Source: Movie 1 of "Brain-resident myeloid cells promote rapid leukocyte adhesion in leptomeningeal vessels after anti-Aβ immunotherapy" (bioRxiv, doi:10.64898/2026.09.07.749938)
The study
The authors use repeated two-photon imaging through cranial windows in living, isoflurane-anaesthetised APP/PS1 mice, a model of amyloid-β plaque deposition, to follow microglia, blood vessels and immune cells after anti-amyloid antibodies or control IgG.

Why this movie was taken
It belongs to Movies 1-3, cited for microglial behaviour near plaques; this one is the control IgG condition. The mice (APP/PS1; Tmem119-tdTomato, 9-12 months, somatosensory cortex) express tdTomato in resident microglia; plaques are labelled with methoxy-X04, injected 24 h before imaging. The movie has no caption: white is presumably microglia and cyan the plaque. Left panel: baseline; right panel: 1 week after IgG, apparently the same field. The printed clock runs from 0 to 6 min in each panel. Yellow arrows are not explained. Scale bar 20 µm. Dose and imaging depth are not stated for this movie.

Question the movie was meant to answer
How do microglia around an amyloid plaque behave over minutes, and how do their positions and the plaque compare between baseline and one week after control IgG?

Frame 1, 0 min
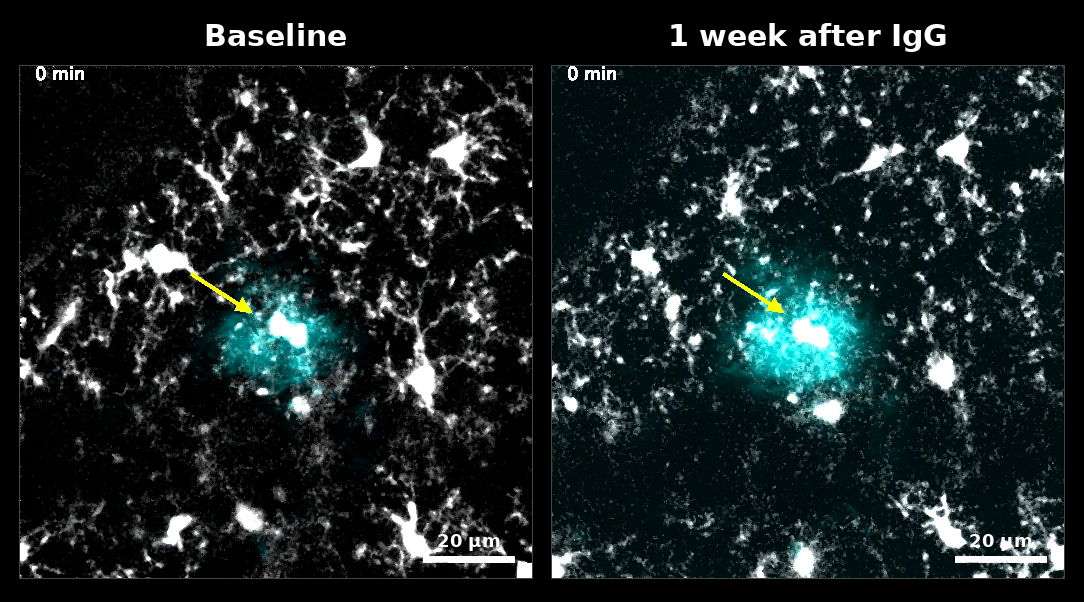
Resident microglia, marked by tdTomato from the Tmem119 locus, share this patch of cortex with an amyloid plaque whose β-sheet fibrils bind methoxy-X04. In healthy cortex, microglial somata stay largely in place (about 95% over 24 h in one two-photon study [PMC10629543]) while fine processes extend and retract over minutes. Near amyloid, other work shows that microglia cluster, wrap the plaque and take up or compact fibrils, partly through TREM2 signalling. Anti-amyloid antibodies could also engage their Fc receptors; control IgG should not target the plaque, so this pair shows baseline behaviour and ordinary drift over a week.

At baseline, microglia away from the plaque are ramified, with thin branched arbors. A two-lobed tdTomato-bright body, probably one or two somata, sits within the roughly 25-30 µm plaque among small puncta, probably process tips or cross-sections, and another lies at its edge. One week later both are still there, within about 2 µm. Several other somata can be matched at offsets of 2-7 µm, larger in the tissue above the plaque and mostly in one direction, which suggests a stable network in slightly warped tissue. The large soma beside the plaque is not in its place: the nearest soma lies about 9 µm away, close to a smaller bright body that sat beside it at baseline, so cell identity is open. Two somata in the tissue well beneath the plaque are also missing and one stands between their former places. Movement or a different depth could explain these. Arbors look more broken up, which a slight depth difference could also explain. The plaque looks brighter, but its background is raised too, so this alone does not show growth. Motility cannot be judged yet.

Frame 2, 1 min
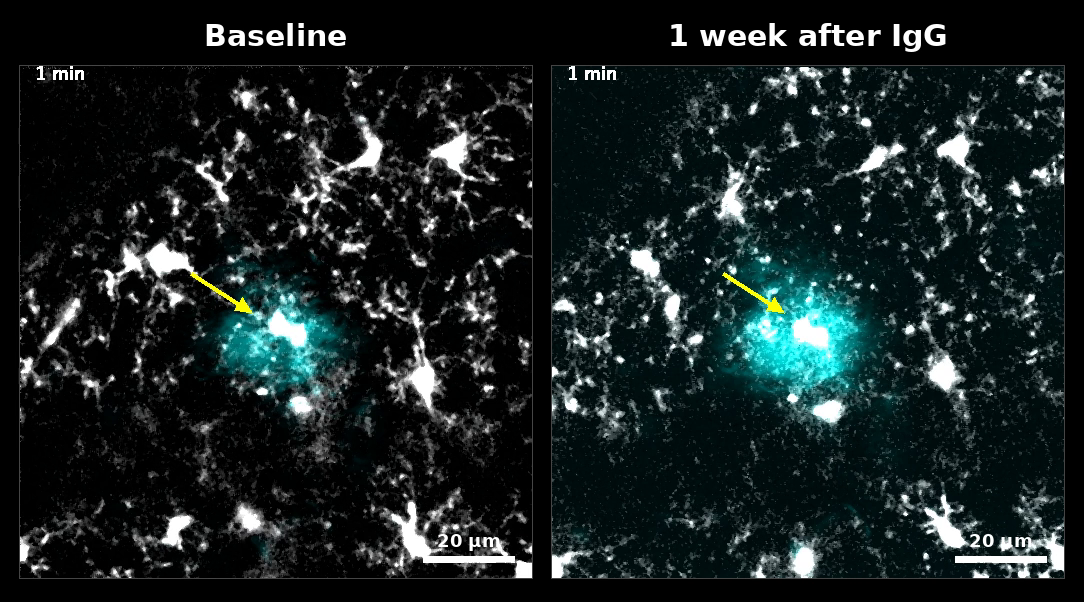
Over this first minute the microglia keep their cell bodies in place and rework their fine branches, the usual pattern of surveillance. At baseline, a hooked, almost closed process beside the curved soma above the plaque opens into a more branched shape, and that soma's neighbouring branch looks thicker. The cell flanking the plaque keeps its main stem, but its thin side branches change in outline and brightness. This probably reflects local actin-driven extension and retraction, although a small focus shift could also make thin branches appear or fade, and one interval cannot separate the two.

The two-lobed body inside the plaque and the body at its edge hold their position and shape in both sessions, so the plaque-associated cells show no obvious movement. Their tips are hard to follow against the methoxy-X04 signal. After one week, somata are equally stationary, with only small changes among the fragmentary processes. Isoflurane can itself alter process motility, so these speeds may not match the awake brain.

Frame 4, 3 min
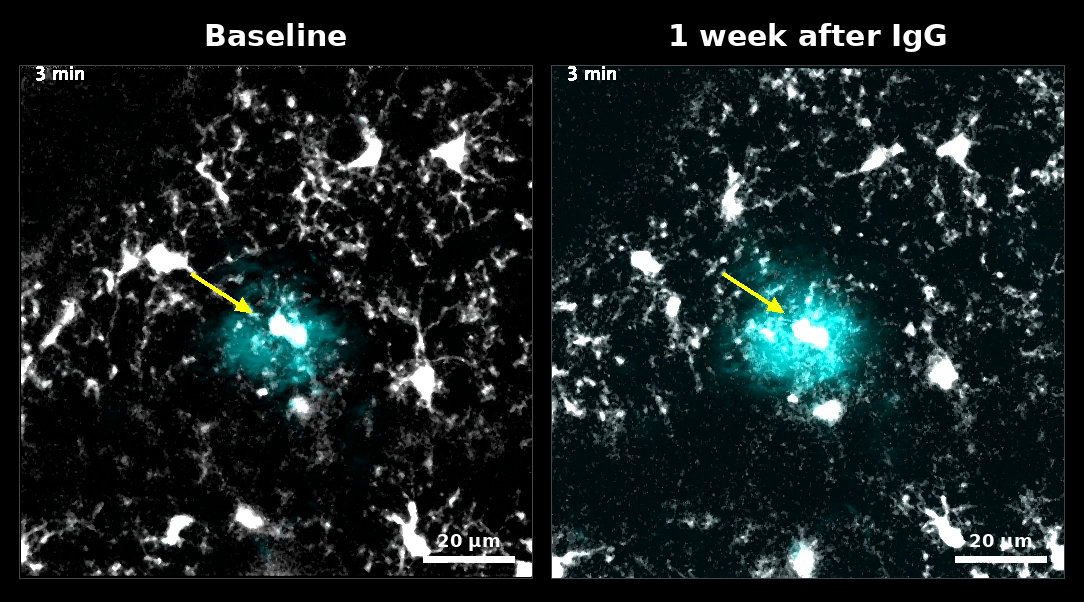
The microglia keep remodelling their arbors around fixed cell bodies, and at baseline the changes now run in both directions within single cells. The curved soma above the plaque loses much of the thick branch noted earlier, while the nearby branched cluster spreads toward the plaque. The flanking cell's paired stem strands shorten to a small loop at the stem base. A fine arched process beside its soma, already faintly present at 1 min, becomes thinner, smoother and more continuous by 3 min, so this is refinement of an existing branch and not new outgrowth. A thin process between the soma on the plaque's other side and the plaque's upper margin stays traceable along the same path, though it dims; it may be a contact, but its presence cannot show attraction to amyloid. Part of this may be a focus shift, since the plaque-edge body and the haze beneath the plaque dim together.

The two-lobed body stays put in both sessions, consistent with stable plaque association. After one week, the soma beside the plaque builds a bright strand across the roughly 5 µm gap to the nearest elongated bright body by 2 min, and the strand has largely broken up by 3 min, leaving the soma rounder. This could be a brief extension and withdrawal, or a branch passing through focus. The cell above the plaque narrows. These small process changes give no sign of plaque removal over minutes.

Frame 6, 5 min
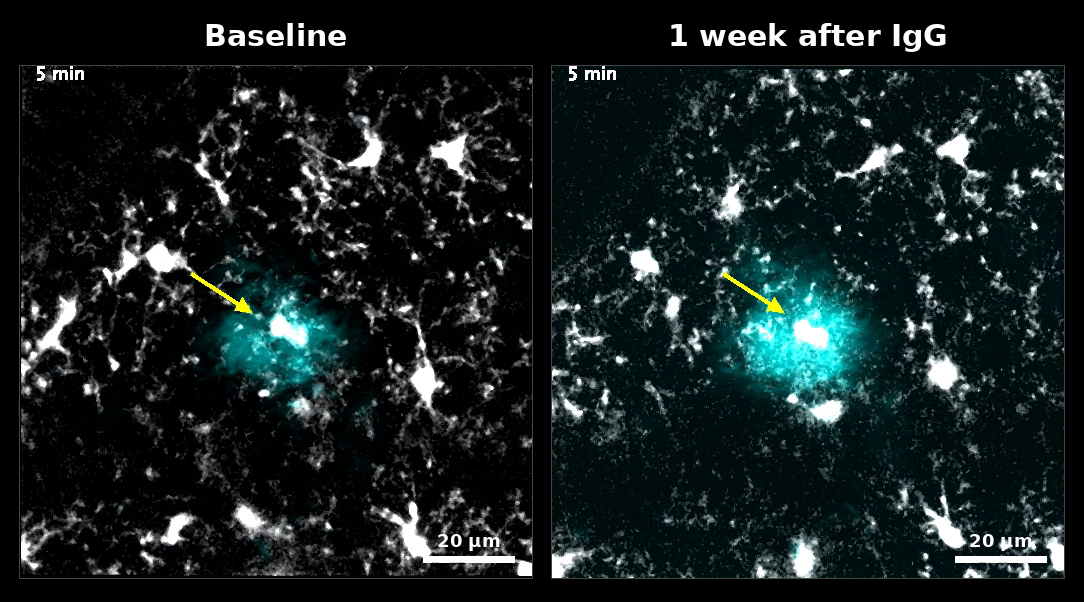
The microglia go on remodelling branches around anchored somata, and extension and loss again occur side by side. At baseline, the curved soma above the plaque sends a thin, straight process away from its body, about 10 µm long at 5 min. Its inner part lies on a track already faintly occupied at 3 min, so an existing branch has probably lengthened or become better aligned with the focal plane. The branched cluster beneath it breaks into separate pieces. The flanking cell keeps both its stem and the fine arched process beside its soma, and the outer part of that arch is clearest at 4-5 min. It therefore persists while neighbouring branches turn over. Change within minutes fits actin-driven surveillance, which in other work depends on Arp2/3 [PMC12993954], although branches crossing the focal plane could look similar.

The thin process between the neighbouring soma and the plaque's upper margin dims to a beaded, interrupted line, and that soma's plaque-facing end becomes blunter. This weakens the idea of a lasting contact and suggests partial withdrawal or a focus change.

After one week, the cell above the plaque loses much of its upward extension. In both sessions the two-lobed body stays in place and the plaque keeps its outline, so local process motility continues without visible recruitment of somata or plaque clearance.

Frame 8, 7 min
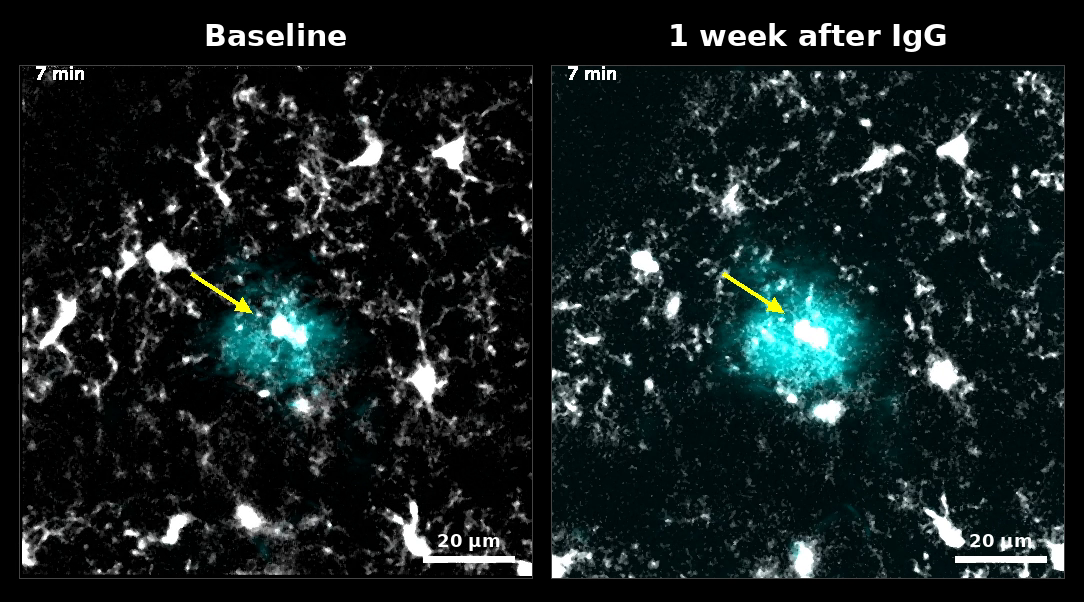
The microglia keep turning over fine processes while their somata stay anchored. At baseline, the curved soma's straight process keeps its full length at 6 min and by 7 min shows mainly its inner part, roughly 7 µm, with a dimmer outer end. The distal end may have withdrawn, but the branch itself persists. The flanking cell's arched process, strong at 5 min, breaks up by 6 min. Between the elongated cell and the plaque, a blunt, bright tip is replaced over two minutes by a longer, thinner, curved process, probably as material is redistributed along a cytoskeleton-driven branch. The elongated cell's own lower branch also brightens toward it. Puncta between the neighbouring soma and the plaque now form a more continuous strand, but it does not clearly make a lasting contact.

After one week, the cell above the plaque looks dimmer at its centre and more branched to one side, which could be remodelling or a focus shift. Beside the small punctum at the plaque's lower margin, a new tdTomato-bright tip appears on the plaque side, faint at 6 min and clear at 7 min, while most other microglial signal dims. It is probably a process reaching the plaque edge or one entering the plane. In both sessions the two-lobed body and the methoxy-X04-labelled plaque hold their place and outline. Under control IgG, microglial branches therefore remain dynamic, with no visible soma recruitment or plaque loss over minutes; the brighter plaque at one week still cannot be read as growth.

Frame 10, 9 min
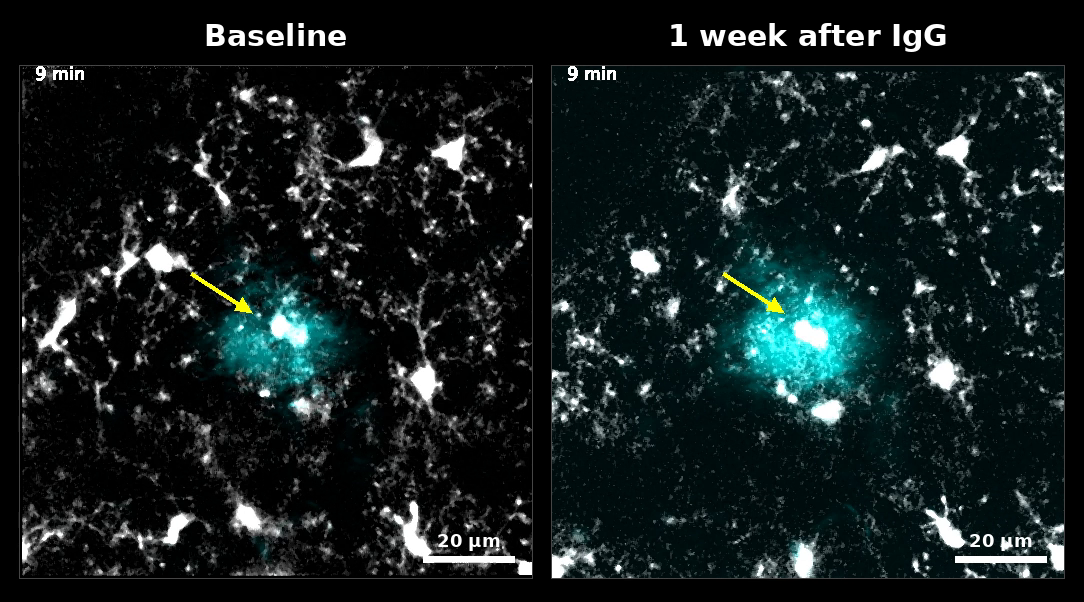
The microglia continue to turn over branches around fixed somata. At baseline, the flanking cell's fork, already visible at 7 min, becomes clearer by 8 min and stays so at 9 min, as the inner part of the arm leading away from the plaque strengthens. This probably reflects an existing branch filling, or coming into better focus. The bright strands of the cluster beneath the curved soma thin over the same interval, so gain and loss still occur together.

The curved soma's straight process stays on the same track from 7 to 9 min, with its inner part distinct and its outer end fading. A branch that keeps its place while its end varies is better described as persistent than as a short-lived probe.

After one week, the new tip beside the small punctum at the plaque's lower margin grows brighter through 8 and 9 min, forming a roughly 3-4 µm structure on the plaque side. Most microglial signal in that session is falling, so this is a local gain, probably a process tip advancing to the plaque edge, though entry from another depth is possible. The cell above the plaque becomes narrower and dimmer, and some microglial puncta at the plaque's upper margin fade, perhaps as tips withdraw. The two-lobed body and plaque outline hold in both sessions, showing stable association without detectable clearance over minutes.

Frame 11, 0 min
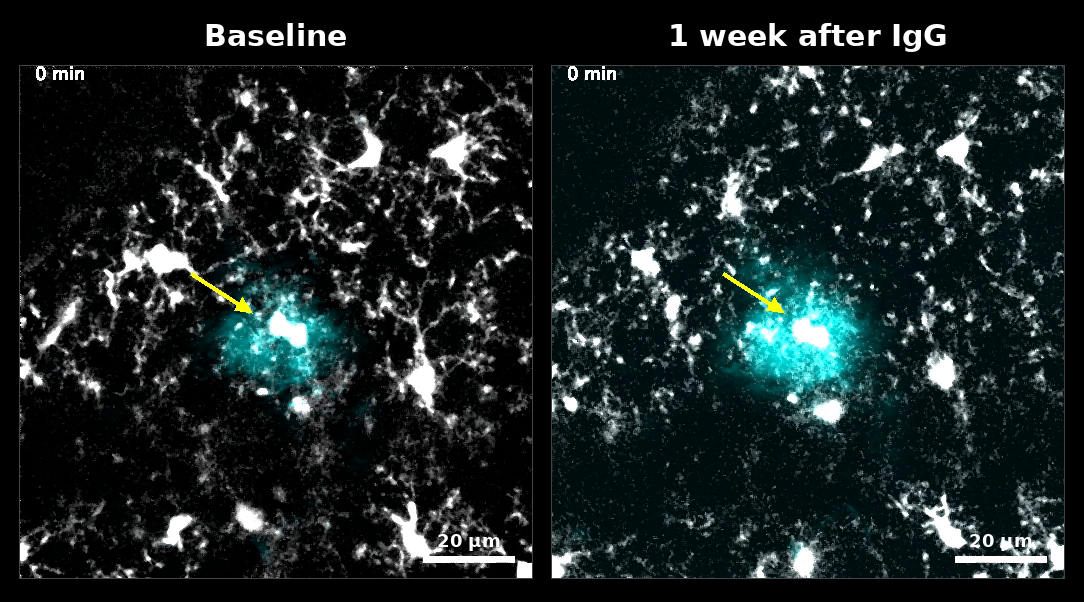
The clock has returned to 0 min, so the movie has restarted: the microglia have not regrown their arbors, and this frame is best used to compare the start with 9 min. Across those nine minutes, microglial somata and the two-lobed body in the plaque keep their places in both sessions, and the methoxy-X04 outline holds, so net change is confined to processes and signal strength.

At baseline, branches around the curved soma and the flanking cell are fuller and more continuous at the start than at 9 min. The area of detectable tdTomato signal falls by about a quarter at baseline and a third after one week, while methoxy-X04 does not fall. Retraction may contribute, but such a broad loss in both sessions fits photobleaching or a slow depth shift better than coordinated withdrawal. Bleaching alone cannot explain why the elongated soma at the far side becomes thicker and brighter, or why the tip beside the small punctum at the plaque's lower margin is absent at the start and bright at 9 min after one week; these need local movement or a depth change.

The flanking cell's fork, its arched process, the curved soma's straight branch and the neighbouring soma's thin process toward the plaque's upper margin are all present at the start. These branches keep their routes for minutes while their brightness and ends vary. Local motility remains plausible, but its rate is uncertain.

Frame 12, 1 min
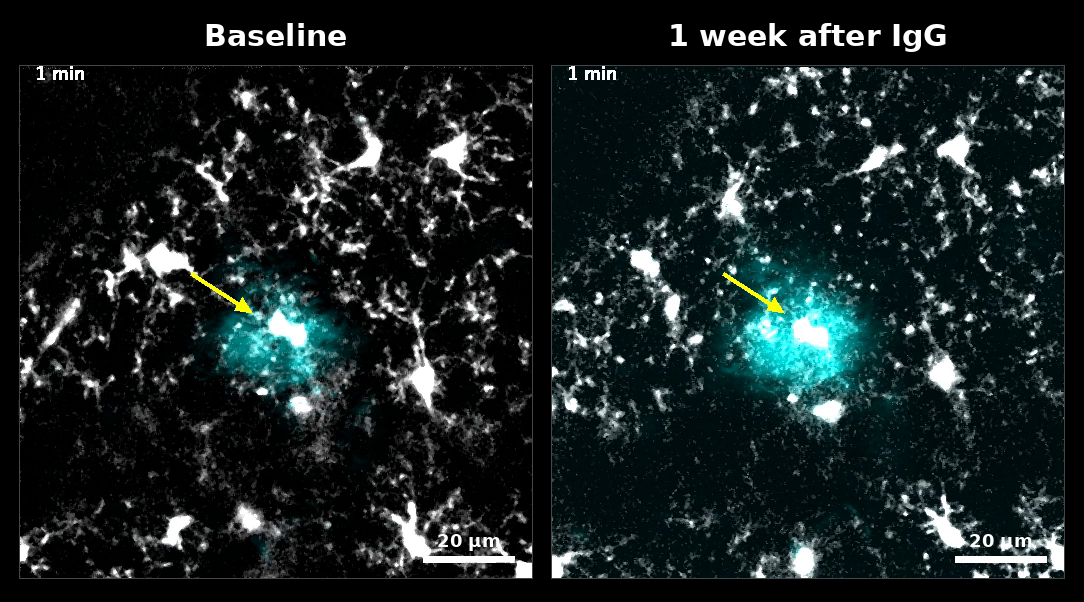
The microglia rework fine branches around fixed somata, but this is the replay of the opening minute already described, so it adds detail rather than an independent repeat. At baseline, the looped process beneath the curved soma opens into shorter branches while that soma's plaque-facing arm becomes thicker and more continuous with them. The flanking cell's main stem broadens near its soma, whereas its upper thin process and outward side branch fade. Gain and loss so close together favour local, probably actin-driven remodelling over uniform dimming, although a slight depth shift could contribute.

The neighbouring soma's thin process toward the plaque's upper margin dims slightly and becomes more beaded within this minute, but its route can still be followed to the margin, so a contact lasting more than a minute remains possible. The two-lobed body and the methoxy-X04 outline hold in both sessions. After one week, changes are confined to small processes and puncta, including a slight strengthening of the strand between the neighbouring soma and the elongated bright body beside it, with no visible soma recruitment or amyloid removal.

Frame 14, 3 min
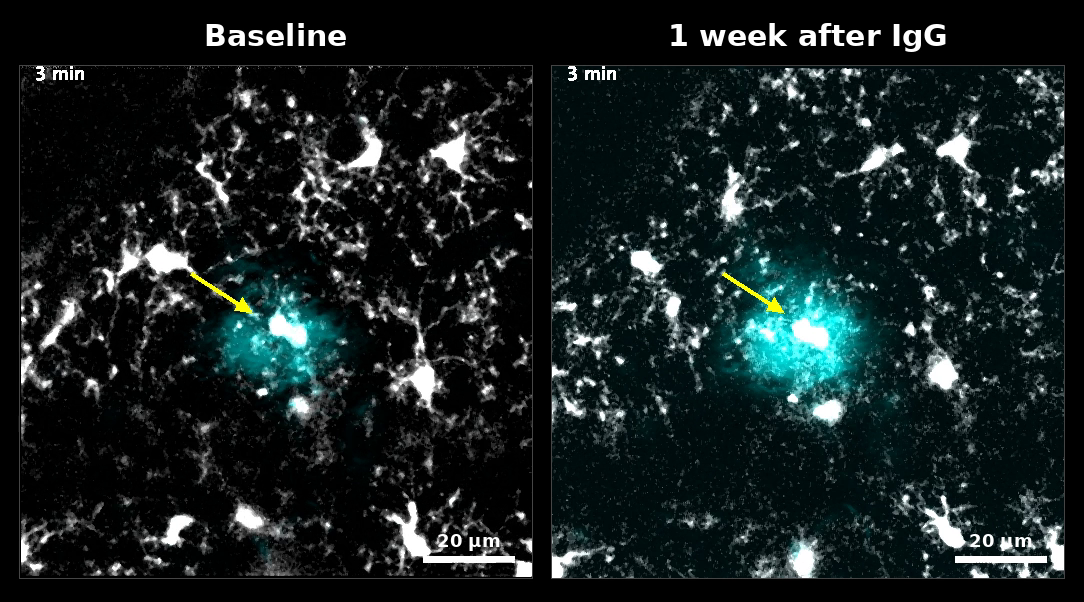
The microglia keep their somata fixed while their branches change, but this is a replay of the same 1-3 min interval, so it refines the earlier account without repeating the experiment. At baseline the changes come in two steps. By 2 min the curved soma has lost most of its thick plaque-facing arm, while the flanking cell keeps a robust stem, so this loss looks local and may be actin-driven retraction.

By 3 min the flanking cell's stem has thinned and its arched process, present throughout, has become smoother and more distinct, just as the plaque-edge body, the haze beneath it and many tdTomato puncta within the plaque dim. That coincidence makes a depth shift a strong alternative, so the clearer arch is not evidence of outgrowth. The neighbouring soma's strand along the plaque's upper margin thins but keeps its route.

After one week, the change also has two steps: the soma beside the plaque is joined to the nearby elongated body by a bright, narrow strand at 2 min, and the strand has mostly broken up by 3 min. Such a rise and loss within two minutes is compatible with a process extending and withdrawing, although focus could do the same. The two-lobed body and the methoxy-X04 outline hold in both sessions.

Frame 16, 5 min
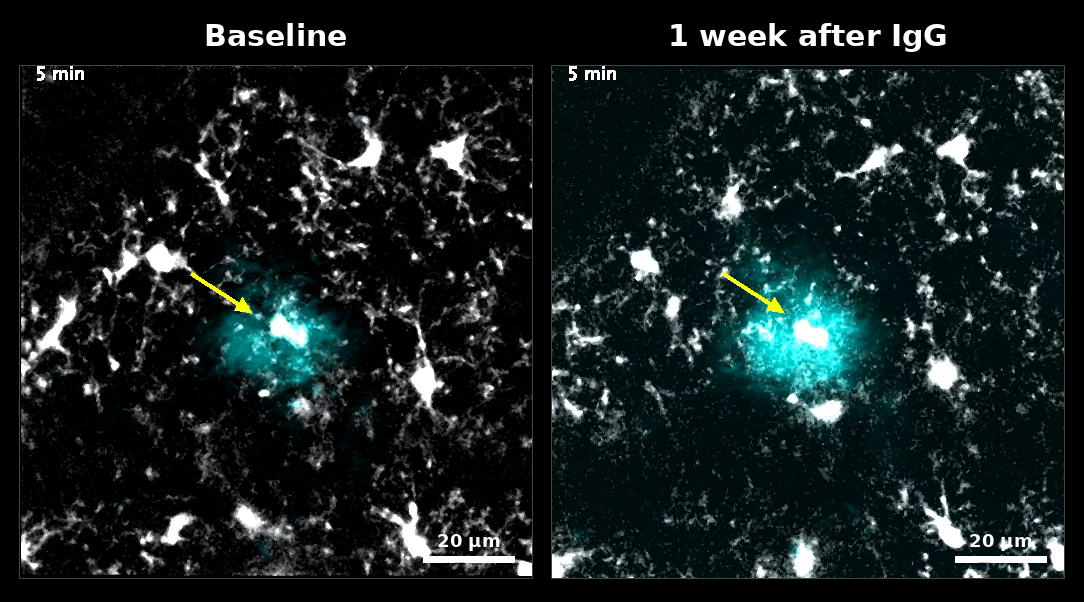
The microglia again keep their somata fixed while fine branches change; as a replay of 3-5 min, this adds only the order of events. At baseline, the neighbouring soma's strand along the plaque's upper margin becomes beaded by 4 min and more broken by 5 min. The branched processes between that soma and the plaque thin progressively, and its plaque-facing end dims by 5 min. These steps could be retraction from the plaque side, but the elongated soma farther out thickens and brightens steadily while the plaque-edge body fades, so a gradual depth shift or tilt probably contributes.

The curved soma's straight process shows only a faint inner segment at 4 min and is continuous for about 10 µm at 5 min, so its outer part either extended or entered focus within about a minute. The flanking cell's arched process stays in place throughout and is clearest at its outer end at 4-5 min.

After one week, the cell above the plaque keeps its upward extension until 4 min and loses most of it by 5 min. The two-lobed body and methoxy-X04 outline hold in both sessions.

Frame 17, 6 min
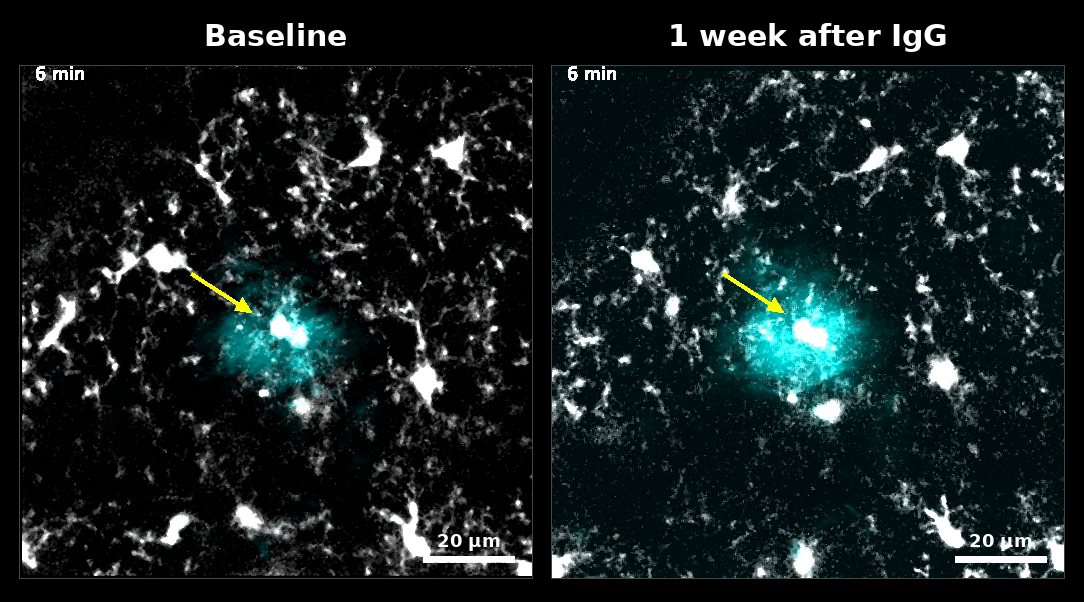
The microglia again keep their somata fixed and rework fine processes, and this replay narrows the timing of one change. At baseline, the blunt, bright tip between the elongated cell and the plaque gives way to a longer, thinner, curved process within about a minute. This could be actin-driven extension and redistribution of cytoplasm along a branch, or another part of the branch entering focus. The strand descending from the neighbouring soma breaks up near its origin, and the flanking cell's arched process fragments, while the curved soma's straight process keeps its length and dims only slightly. Branch loss is therefore selective within one minute.

The baseline plaque-edge body looks brighter and more compact after its earlier dimming, so the focus probably fluctuates rather than drifting one way. After one week, the plaque-edge body loses its visible link to the small punctum beside it, a faint wisp of tdTomato signal appears on the punctum's plaque side, and the cell above the plaque looks more broken up. The two-lobed body and methoxy-X04 outline hold in both sessions, with no visible soma recruitment or clearance.

